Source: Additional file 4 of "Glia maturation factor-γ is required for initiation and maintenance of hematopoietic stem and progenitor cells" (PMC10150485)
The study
The authors ask whether and how gmfg, a regulator of the actin cytoskeleton, acts in the development of hematopoietic stem and progenitor cells in zebrafish embryos, and how this relates to blood flow. They use morpholino knockdown, mRNA injection, transgenic reporters and cultured human endothelial cells.

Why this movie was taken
It checks a tnnt2a morpholino that the authors use in their blood-flow experiments. One live lcr:eGFP transgenic embryo injected with tnnt2a morpholino is filmed at 48 hours post fertilization (hpf). Green (eGFP) marks erythroid cells (red blood cells); no other structure is labelled. Single panel, green fluorescence on black. The methods describe anaesthesia with MS-222 and a fluorescence stereomicroscope for this line. A separate movie (Additional file 3) shows an embryo injected with control morpholino. No clock, scale bar or labels are visible in the frames supplied; frame interval, real duration and embryo orientation are not stated.

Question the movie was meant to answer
What is the state of the heartbeat and circulation in a tnnt2a-morpholino embryo at 48 hpf, judged from the green erythrocytes?

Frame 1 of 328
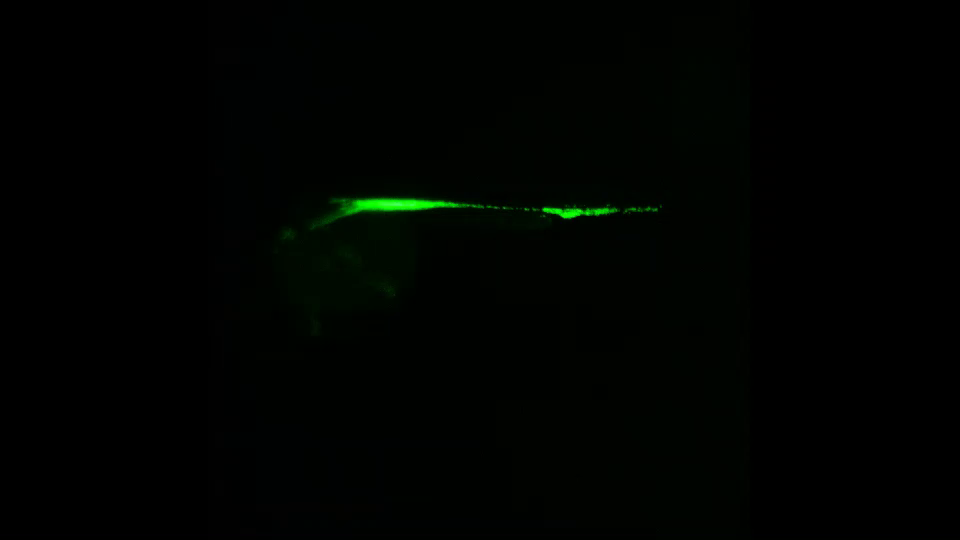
The erythroid cells of this embryo lie in packed, uneven pools along the trunk and tail, a pattern that suggests blood is not being distributed, although one frame cannot show whether it moves. The lcr:eGFP reporter uses globin regulatory DNA, so it marks red cells but neither vessel walls nor heart muscle; the heartbeat must be inferred from what the erythrocytes do.

Normally, primitive erythrocytes arise largely in the intermediate cell mass of the trunk and enter circulation at about 24–26 hpf. By 48 hpf the heart drives them down the aorta and back through the caudal and cardinal veins, and over the yolk to the heart. tnnt2a encodes cardiac troponin T, which sarcomeres need to contract; in other work its loss leaves a silent heart, while red cells still form.

Here, with the head probably at the end with the faint yolk, a dense column fills the anterior trunk axis, tapers to a sparse file of cells, then widens into a second pool, probably around the caudal vein near the tail's start. Only faint signal appears in the head and yolk region. Abundant reporter argues against failed erythropoiesis. Stasis is the likely reading, but the coming frames must test it for pulsing or streaming.

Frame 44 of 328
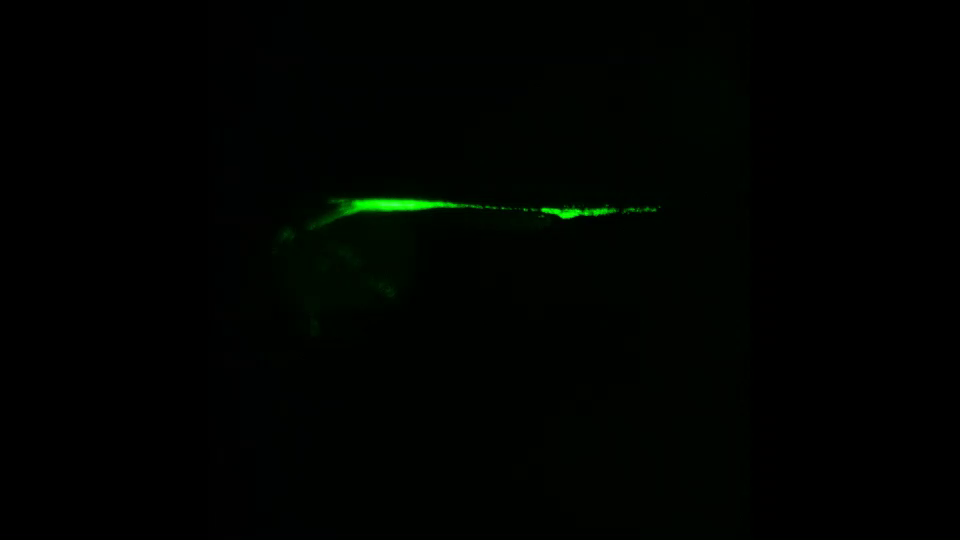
The red cells stay where they were, so the blood is standing still: no erythrocyte visibly streams or advances in pulses. The best test is the sparse file between the two pools, where single cells and gaps can be told apart. The same beaded sequence persists, as do the few cells scattered around the tail pool, and the whole pattern shifts only very slightly together, which is drift of the embryo rather than flow.

A beating heart would keep replacing and reshuffling these cells, so the unchanged order is hard to explain by beats missed between frames. The saturated core of the anterior pool could hide small movements, but its outline and tapered end do not pulse either.

This strengthens the stasis reading and fits loss of cardiac troponin T, without which sarcomeres cannot generate the pressure that drives blood. The heart itself is unlabelled, so a weak, ineffective twitch cannot be excluded, nor can a blocked vessel from this movie alone.

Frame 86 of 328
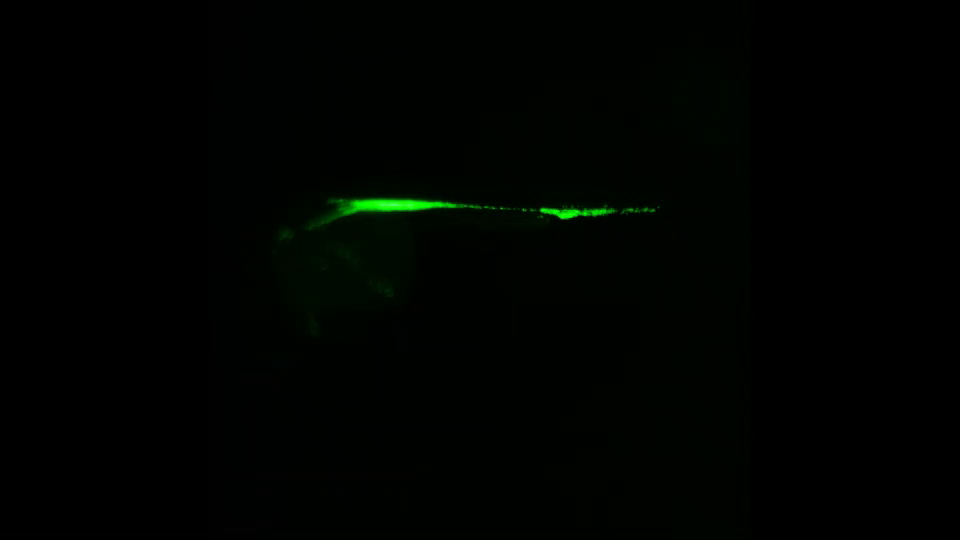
The red cells are still not circulating. In the tail pool, the lower bulge, the notch behind it and the few isolated cells just above the pool all keep their positions relative to one another. The sparse trunk file and the trailing cells toward the tail tip also keep their order, with only a slight shared drift.

This weakens the idea of a feeble heartbeat, mainly because of the trunk file. Even a twitch too weak to produce net flow would probably rock single cells in an axial vessel back and forth, and none visibly sways, although displacements smaller than a cell would escape this resolution. The tail cells are a weaker test: in the control-morpholino movie the packed tail pool and the cells near the tail tip also stay put while blood streams through the trunk. Stillness along the trunk fits loss of the pump better than a single local blockage, which could leave some movement upstream. The faint patches over the head and yolk show no clear streaming either, but they are too dim to tell stalled erythrocytes from autofluorescence.

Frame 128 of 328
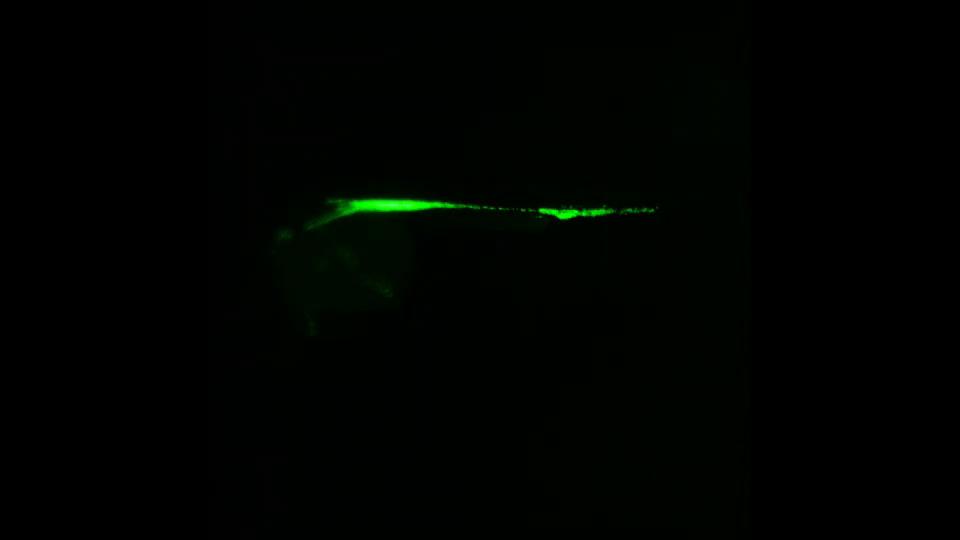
The red cells remain at rest, with no streaming, pulsing or exchange between the pools. At the head-side end of the dense column, the branch angling down toward the yolk keeps its shape and extent. It is probably the common cardinal vein, the route back to the heart. If so, venous blood is not draining into the heart, as expected when the pump draws nothing in. The cells around the tail pool also hold their arrangement, apart from a slight shift shared with the whole embryo.

MS-222 depresses the zebrafish heart, but usual doses cut wall motion in 2-day embryos by only about 30% before the rate falls [PMC2291041]. In the control-morpholino movie erythrocytes stream along the trunk and fill a broad sheet over the front of the yolk, so anaesthesia alone is an unlikely cause, provided both embryos were handled alike. The near-empty yolk here therefore marks a real difference in how blood is distributed.

Embryos at this age can survive without circulation because oxygen diffuses through the skin. That makes this a usable no-flow condition: the aortic endothelium, where blood stem cells emerge, would lack normal shear and pulsatile stretch.

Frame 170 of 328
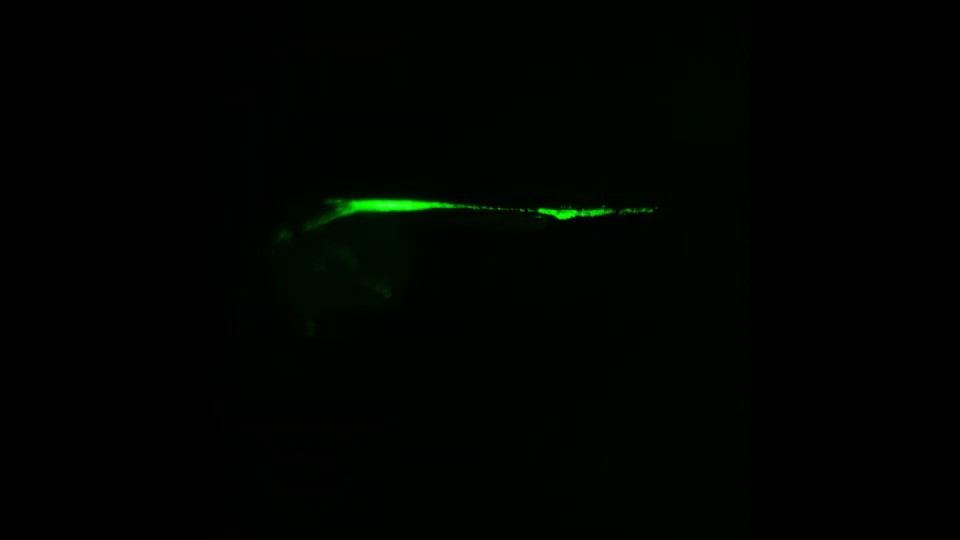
The red cells stay stalled, with no flow or beat-linked movement anywhere along the trunk or tail. The sparse trunk file is the telling part: a surge from even an occasional strong heartbeat should displace its single cells, yet their order and gaps persist throughout. Such a beat during this stretch is therefore unlikely. The loose cells just dorsal to the tail pool and the small pair by its front edge also keep their places, but they may not lie in an open vessel. A similar loose cell above the tail pool stays put in the control-morpholino embryo, where blood is flowing.

The tail pool begins about where a very faint band, probably yolk-extension autofluorescence, ends. This supports placing it at the start of the tail, with its ventral bulge probably in the caudal vein plexus. The control also holds a packed pool there, so the pool itself is not a sign of arrest. Blood stem cells normally lodge in this region after travelling through the circulation. Without flow, that delivery route would be lost too, although no stem cells are labelled here.

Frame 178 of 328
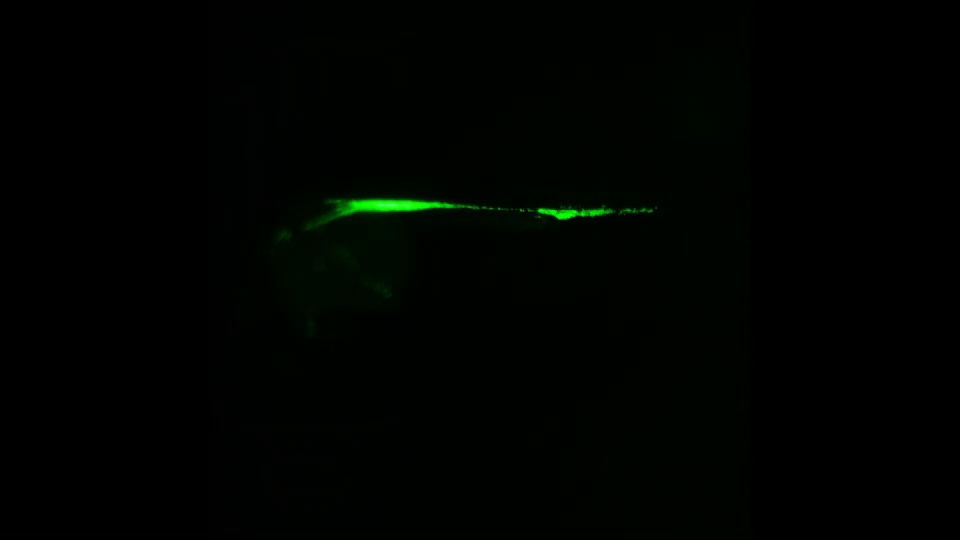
The red cells stay at rest over this short stretch: the single cells in the trunk file keep their order and gaps, the loose and trailing tail cells keep their places, and the common cardinal branch neither fills nor empties. These closely spaced frames make it less likely that a regular heartbeat was missed because widely separated views happened to catch the same phase. In the control-morpholino movie, which has the same frame count and image timing, the blood signal around the heart pulses about every 17 frames. This eight-frame stretch would then span about half a beat, if both embryos were filmed at the same rate, and over the same frames the control's trunk erythrocytes visibly rearrange.

The continued stillness is what loss of cardiac troponin T predicts: the sarcomeres generate no useful force, so no pressure gradient builds between artery and vein. It adds no new information about the cause, because the heart muscle remains unlabelled.

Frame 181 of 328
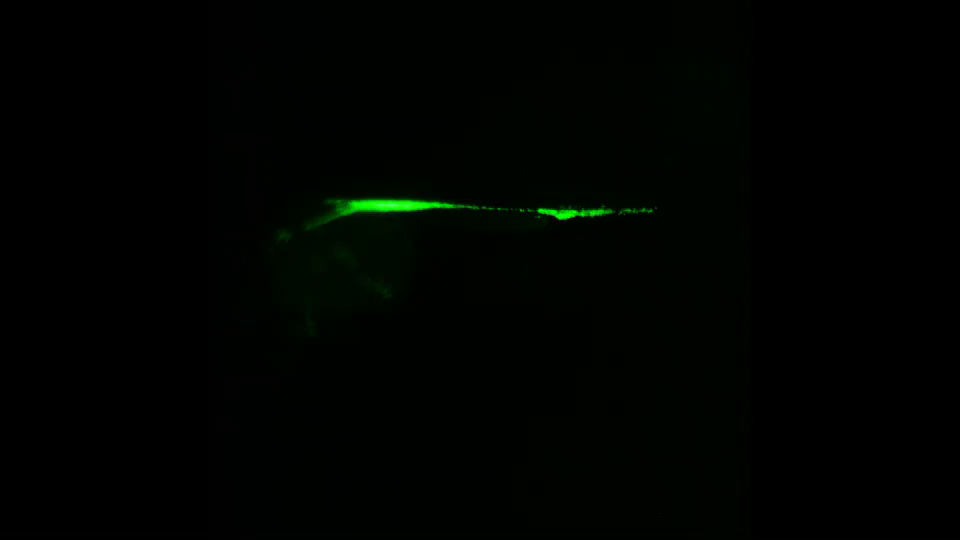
The red cells did not visibly move over these three frames, so the circulation is still at a standstill. In the tail pool, the ventral bulge, the notch behind it, the loose cells dorsal to it and the pair at its front edge all keep their spacing. The small changes in the edges and brightness of single cells are no larger than compression flicker, so they are not evidence of rocking by a weak heartbeat.

In normal embryos at 2 days, aortic erythrocytes average about 390 µm per second [PMC9598615], several cell lengths within a tenth of a second. The control-morpholino movie shows what that does here: over this same step its trunk erythrocytes rearrange visibly, whereas the sparse trunk file of this embryo keeps its order. That fits a heart generating no effective pressure, as expected without cardiac troponin T. The step is only a single refresh of the image, so it rules out ongoing flow at this moment but not an isolated beat at another time.

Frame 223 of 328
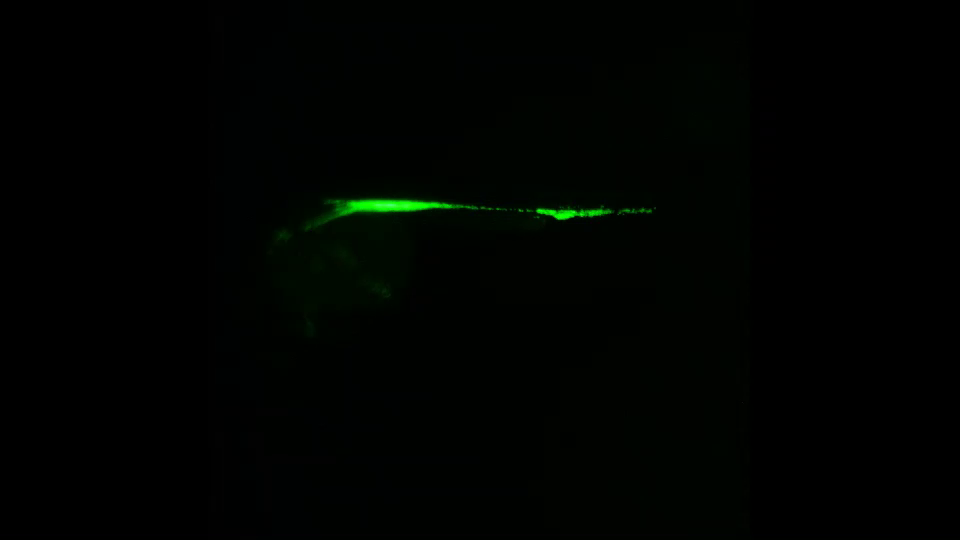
The red cells remain at a standstill over this longer stretch, with neither pulsing nor a slow creep of cells from one pool to the other. The tail pool keeps its ventral bulge and notch, the trunk file keeps its gaps, and the trailing tail cells keep their order, apart from a very slight shift of the whole embryo. The stretch would cover more than two heartbeats at the control-morpholino embryo's rhythm, if both were filmed at the same rate, so a regular beat should have shown. Any pressure difference left between artery and vein is too small to move these cells, although tightly packed cells or collapsed vessel segments could resist a small gradient.

The body itself does not twitch either, but that probably reflects MS-222. Skeletal muscle uses other troponin T genes and should still be able to contract.

The faint head and yolk patches vary only within compression noise and show no flow.

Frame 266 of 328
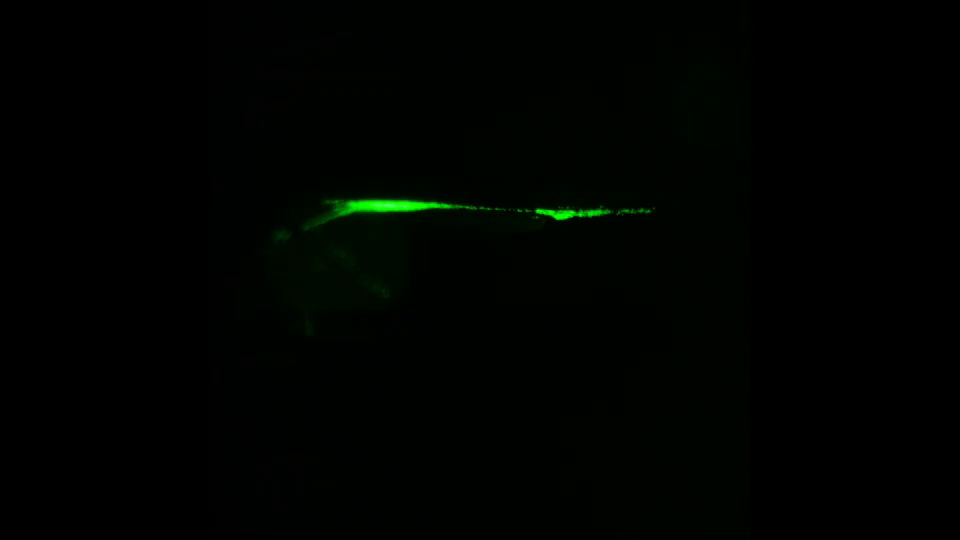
The red cells remain at a standstill, with no streaming, pulsing or net transfer between the pools. The tail pool keeps its ventral bulge, the narrow waist behind it and the small cells at its front edge, and the sparse trunk file keeps its gaps. The anterior column and its cardinal branch show at most a very slight offset toward the head. The dim patch beyond the branch, the trunk file and the tail pool all shift by about the same amount, so this is slight movement of the whole embryo rather than blood draining toward the heart.

This again fits a heart without useful contraction, as expected when cardiac troponin T is lost. The firm conclusion is that there is no detectable circulation; whether the heart muscle still twitches remains untested.

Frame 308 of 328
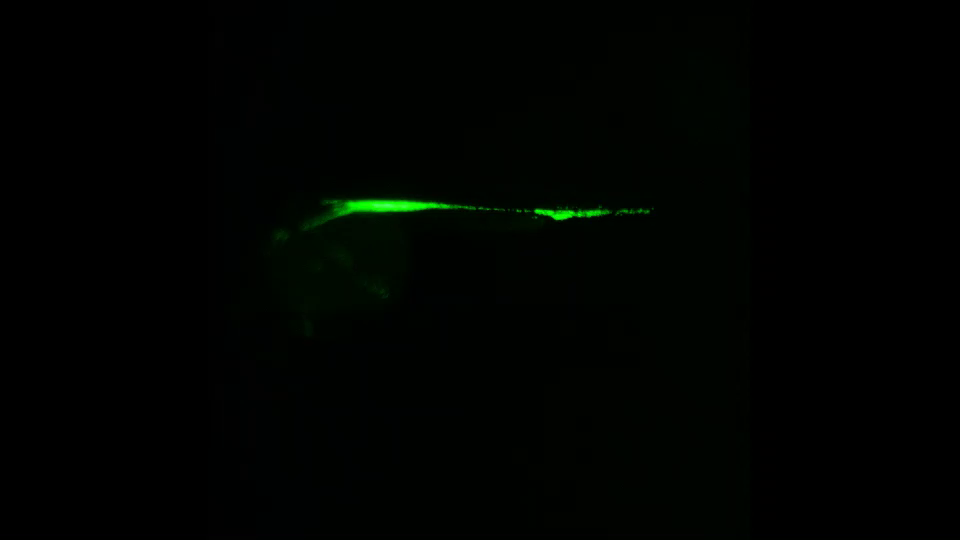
The red cells are still at a standstill, with no pulse, streaming or transfer between the pools. The tail pool keeps its ventral bulge and waist, and the trunk file keeps its gaps. The tail cells, whether packed, loose or trailing, differ at most by a tiny shared offset toward the head, which is better explained by slight body movement than by blood flow.

The distribution of blood does raise a question. The tail pool is not unusual in itself, because the control-morpholino embryo holds a packed pool at the same level. What differs is the front: in the control, erythrocytes cover the front of the yolk and fill head vessels, whereas here they form a dense column above the yolk, with little beyond it. Primitive erythrocytes arise largely along the trunk above the yolk extension, yet the rear part of that stretch holds only a sparse file. Cells may have shifted along the veins before filming, perhaps squeezed by body movements or moved by a brief early heartbeat. This movie cannot tell which, so it shows no detectable circulation at 48 hpf, as expected without cardiac troponin T, but not that flow was always absent.

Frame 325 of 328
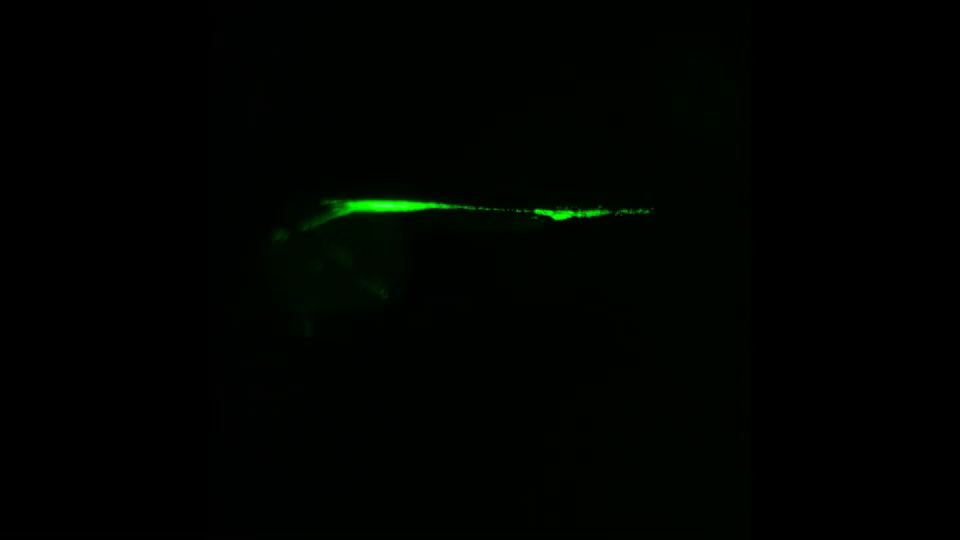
The red cells do not move through these last frames, so the embryo ends the movie as it began, with no detectable circulation. The tail pool keeps its ventral bulge and waist, the pair of cells at its front edge stays put, and the trunk file and cardinal branch keep their arrangement. The faint changes in cell brightness are no larger than flicker.

For the movie's question, the erythrocytes show that the heart is driving no visible blood flow at 48 hpf, whereas in the control-morpholino movie they stream along the trunk and pulse regularly near the heart. Loss of cardiac troponin T would explain this: red cells are made and express the reporter, but sarcomeres without it cannot develop the force to pump them. That supports the morpholino as a no-flow tool, though one embryo with an unlabelled heart cannot prove that every beat is absent. The pooling cannot date the arrest.

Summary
In a normal 48 hpf zebrafish, the heart drives erythrocytes down the aorta and back through the caudal and cardinal veins. Cardiac troponin T, encoded by tnnt2a, lets heart sarcomeres contract in response to calcium.

In this morpholino-injected embryo, lcr:eGFP erythrocytes are abundant but stationary from frame 1 to frame 325. They fill an anterior trunk column with a branch toward the yolk, probably the common cardinal vein, and a tail pool probably around the caudal vein. A sparse file of cells joins the two. The file keeps its order and gaps, and the pools neither pulse, drain nor exchange cells. The only lasting change is a slow shift of the whole pattern toward the head, about 2% of its length over the movie. It is embryo or stage drift, because column, file and tail move together. Closely spaced frames 178 and 181 look the same. Real times beyond 48 hpf are unknown.

In the control-morpholino movie, erythrocytes stream along the trunk, cover the front of the yolk, and pulse near the heart about every 17 frames. No such rhythm is detectable here. Red cells are therefore made and express globin-driven reporter, but nothing visibly moves them, as expected if the heart generates no useful force.

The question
The movie answers the circulation part clearly and the heartbeat part only indirectly. This embryo has no detectable circulation at 48 hpf: the trunk file, where single cells can be followed, is unchanged in frames 1, 128, 178, 266 and 325 apart from shared drift, and frames 178 to 181 show no short-term movement, although the control's trunk blood rearranges in that same step. The still tail cells are weaker evidence, because the packed tail pool and tail-tip cells also stay put in the control.

No effective heartbeat reaches the blood, but the heart muscle is unlabelled, so a weak twitch cannot be excluded. The cause is also inferred: a vascular defect or morpholino toxicity could contribute. MS-222 alone is unlikely if the flowing control was anaesthetised in the same way. One embryo of each kind cannot show how consistent the effect is.

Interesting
1. The erythrocytes form a dense column above the yolk and a tail pool, with few cells above the rear yolk extension although many arise along there. The control has a similar tail pool but no such column, and its blood covers the yolk and reaches the head. Cells may have been displaced by body movements or a brief early heartbeat, or that vein segment may be narrow. The pattern is certain, the cause is not. Filming gata1:dsRed; kdrl:GFP morphants from 22 hpf, with and without muscle paralysis, would separate these.

2. The probable common cardinal vein holds erythrocytes that thin out toward the yolk, with only dim patches beyond, where the control has a broad, bright sheet of blood. Blood may stall before the heart's inflow, or the vein may be narrowed without flow. I am moderately sure of the vessel, unsure of the cause. Endothelial imaging and dye injection would test whether it is open.

3. Loose cells lie just dorsal to the tail pool. They could be trapped in the caudal artery or the bases of intersegmental vessels, or lie outside vessels after leakage. A similar still cell in the control suggests that they need not result from lost flow. Confidence is low; confocal imaging with an endothelial reporter would locate them.

